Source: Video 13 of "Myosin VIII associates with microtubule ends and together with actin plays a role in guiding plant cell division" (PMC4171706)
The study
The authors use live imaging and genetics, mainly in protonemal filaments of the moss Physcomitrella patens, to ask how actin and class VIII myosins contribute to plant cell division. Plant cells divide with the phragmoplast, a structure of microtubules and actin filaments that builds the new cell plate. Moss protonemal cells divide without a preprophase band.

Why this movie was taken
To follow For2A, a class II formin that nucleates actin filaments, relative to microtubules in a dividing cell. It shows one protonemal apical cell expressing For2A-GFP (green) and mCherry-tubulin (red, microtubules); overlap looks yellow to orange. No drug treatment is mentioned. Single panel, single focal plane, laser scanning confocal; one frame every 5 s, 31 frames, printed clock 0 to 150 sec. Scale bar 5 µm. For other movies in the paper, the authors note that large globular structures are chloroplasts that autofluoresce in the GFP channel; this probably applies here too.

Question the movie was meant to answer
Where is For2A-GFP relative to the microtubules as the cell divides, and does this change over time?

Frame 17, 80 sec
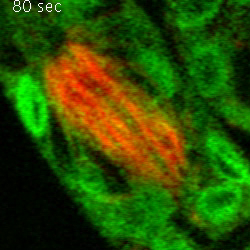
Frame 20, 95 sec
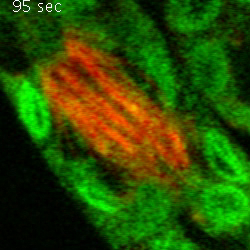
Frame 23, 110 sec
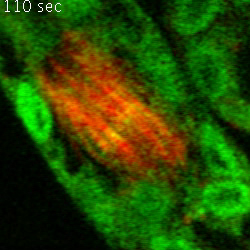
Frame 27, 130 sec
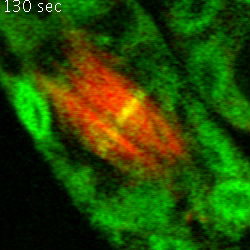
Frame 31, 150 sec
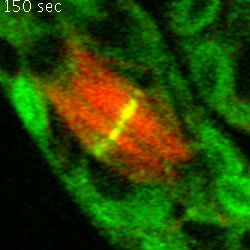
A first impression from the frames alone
For2A concentrates at the division plane before tubulin shows any midline gap. Seen: midzone For2A-GFP patches recur from 95-110 s, become a short bar by 125 s and a band across most of the array by 140-150 s. Tubulin stays continuous through the band and looks slightly stronger there than just beside it. Established: a mature phragmoplast usually shows a tubulin-poor midline where the cell plate forms. Inference: For2A may be captured by antiparallel microtubule overlaps, by an overlap-binding protein, or by the first vesicles, making the formin an early marker of the plane rather than a follower of a visible plate. The band matures within about 25-35 s, so relocation of existing protein is more likely than synthesis.

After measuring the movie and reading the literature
Formin reaches division plane before microtubule gap appears
In one dividing moss cell, the actin-building protein For2A gathers in a line across the middle before the microtubules there thin out, but cell-plate membrane in two other cells of the same study also gathers before the thinning, so the order does not show that For2A comes before the new cell plate.

The deciding test, For2A and membrane in one cell, does not exist in this paper, and only one cell shows For2A arriving. What follows is one For2A cell, set against two cells stained for membrane.

Moss cells build a new wall from the middle outward inside the phragmoplast. The first reader noticed that the formin For2A gathers at the division plane while microtubules there look unbroken, and asked whether it marks the plane before a plate exists.

The observation holds, with trimming. With channels separated, For2A is securely above earlier fluctuation from 110 s and 2.6 times its surroundings at 150 s, still climbing. The patches at 95-105 s are no larger than a rise at 20 s, in early anaphase. Tubulin shows no dip when For2A arrives. A small tubulin peak at 110-120 s survives bleed correction by only about two standard deviations; later the peak is what bleed would give, and a dip of a few percent could be hidden at the end. The other For2A movie, at a later stage, has an equally bright band over a tubulin dip of 7-17%, so a mature gap is visible through the band.

The interpretation is weaker, because a missing gap does not mean a missing plate. In 2 of 2 cells where membrane arrival can be seen, FM4-64 gathers before tubulin dips. In wild type it appears at about 80 s and the dip at about 270 s; correcting measured dye bleed would bring the dip to about 150-170 s. In a myosin VIII null cell membrane appears at about 350 s and tubulin dips only after about 1240 s, with the caution that tubulin is near saturation. Staged by loss of microtubules near the poles, For2A comes between 2 s before and 20 s after membrane, one cell against one, so the order is open.

The best account is that For2A arrives at the same stage as first plate membrane. That membrane recruits it, perhaps through its lipid-binding PTEN domain, is inference. Capture by microtubule overlaps remains possible; the weak anaphase rise speaks for it, the lack of a narrow band before 110 s against it. Relocation rather than synthesis is reasonable from speed alone and untested.

The paper already states that For2A is enriched as soon as the phragmoplast forms, and Figure 9A shows this cell with a GFP band and no tubulin gap. What is left is the explicit order and the approximate match to membrane timing. In tobacco, membrane and actin already are known to gather together at the equator. I score it low: real, in the paper, and a tubulin gap is simply a late landmark.

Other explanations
1. Capture by antiparallel overlaps or an overlap binder (MAP65, kinesin, Myo8A). For: a tentative tubulin peak at 110-120 s; a weak, broad midplane For2A rise at 20-50 s in anaphase (z 3.2 at 20 s), which counts against my reading that For2A ignores the interzone; Myo8A-GFP is reported at the midzone before and during anaphase. Against: no narrow For2A band before 110 s although interzonal microtubules are present; Figure 9A legend says For2A is not associated with the spindle to 75 s. Overlaps were not imaged. Likelihood 0.35, not exclusive of membrane.
2. For2A leads the membrane. For: not excluded, since two of the three stagings put the two within about 4 s. Against: the third puts FM4-64 about 20 s first. Likelihood 0.15.
3. Recruitment by actin. For: actin is reported at the midzone once the phragmoplast forms. Against: no direct evidence; no LatB test of For2A found in the passages read. Likelihood 0.2, not exclusive.
4. Bleed or clipping hiding a dip. For: simultaneous acquisition; slopes 0.04-0.16; corrected late excess -3 to +4. Against: the other For2A movie, same microscope type, shows a dip of 0.83-0.93 under an equally bright band, and at 110-120 s the correction leaves an excess. Likelihood of a hidden gap at onset 0.05; of a shallow one at 140-150 s about 0.3.
5. New synthesis: too fast (established knowledge). Likelihood under 0.03.

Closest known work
Nearest: PMC4171706 (opened; source): same cell, same early For2A enrichment. Left as new: only the stated order against the tubulin gap and the staging against FM4-64 (1 cell against 1).
PMC3817587 (opened, review): reports from van Gisbergen 2012 that For2A's PTEN domain binds PI(3,5)P2 and that For2A sits at plasmalemma turnover sites; no phragmoplast timing in the passages returned.
PMC2490694 (opened): tobacco BY-2, FM4-64 gathers at the equator from anaphase to telophase with actin concomitantly; no formin, no tubulin gap.
PMC6982070 (opened): refers to an AtFH14 domain construct on preprophase band, spindle and phragmoplast in BY-2; differs in being on the spindle.
PMC6888108 (opened): refers to class I formin AtFH5 as having a role in cytokinesis; different class.
PMC12708537 (opened): other moss proteins (CYR, SpinMi) at the phragmoplast midzone; not formins.
Not read: van Gisbergen 2012, cited by the source for phragmoplast For2A; the id tried, PMC3410418 (from memory, unconfirmed), is not in the open collection.

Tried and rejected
95-105 s patches as secure onset: rejected, no larger than the 20 s rise. Tubulin rise at 140-150 s as an overlap marker: rejected, within bleed. Video 9's early tubulin bump (12-14 at 63-127 s against 3-5 elsewhere) as firm support for a For2A-independent bump: downgraded, since the 0.077 bleed accounts for part of it. The '3 min' membrane lead in Video 9: reduced to at least about 70-90 s after bleed. Strip-by-strip green/red correlation: changes sign, no conclusion. Video 10 was first viewed only before onset, then measured through onset. Video 11 starts with a finished plate. The first Video 9 alignment failed on array size and was rerun. Video 14 dip values after about 220 s are less reliable: the red minimum drifts 3-4 px off the fitted line.

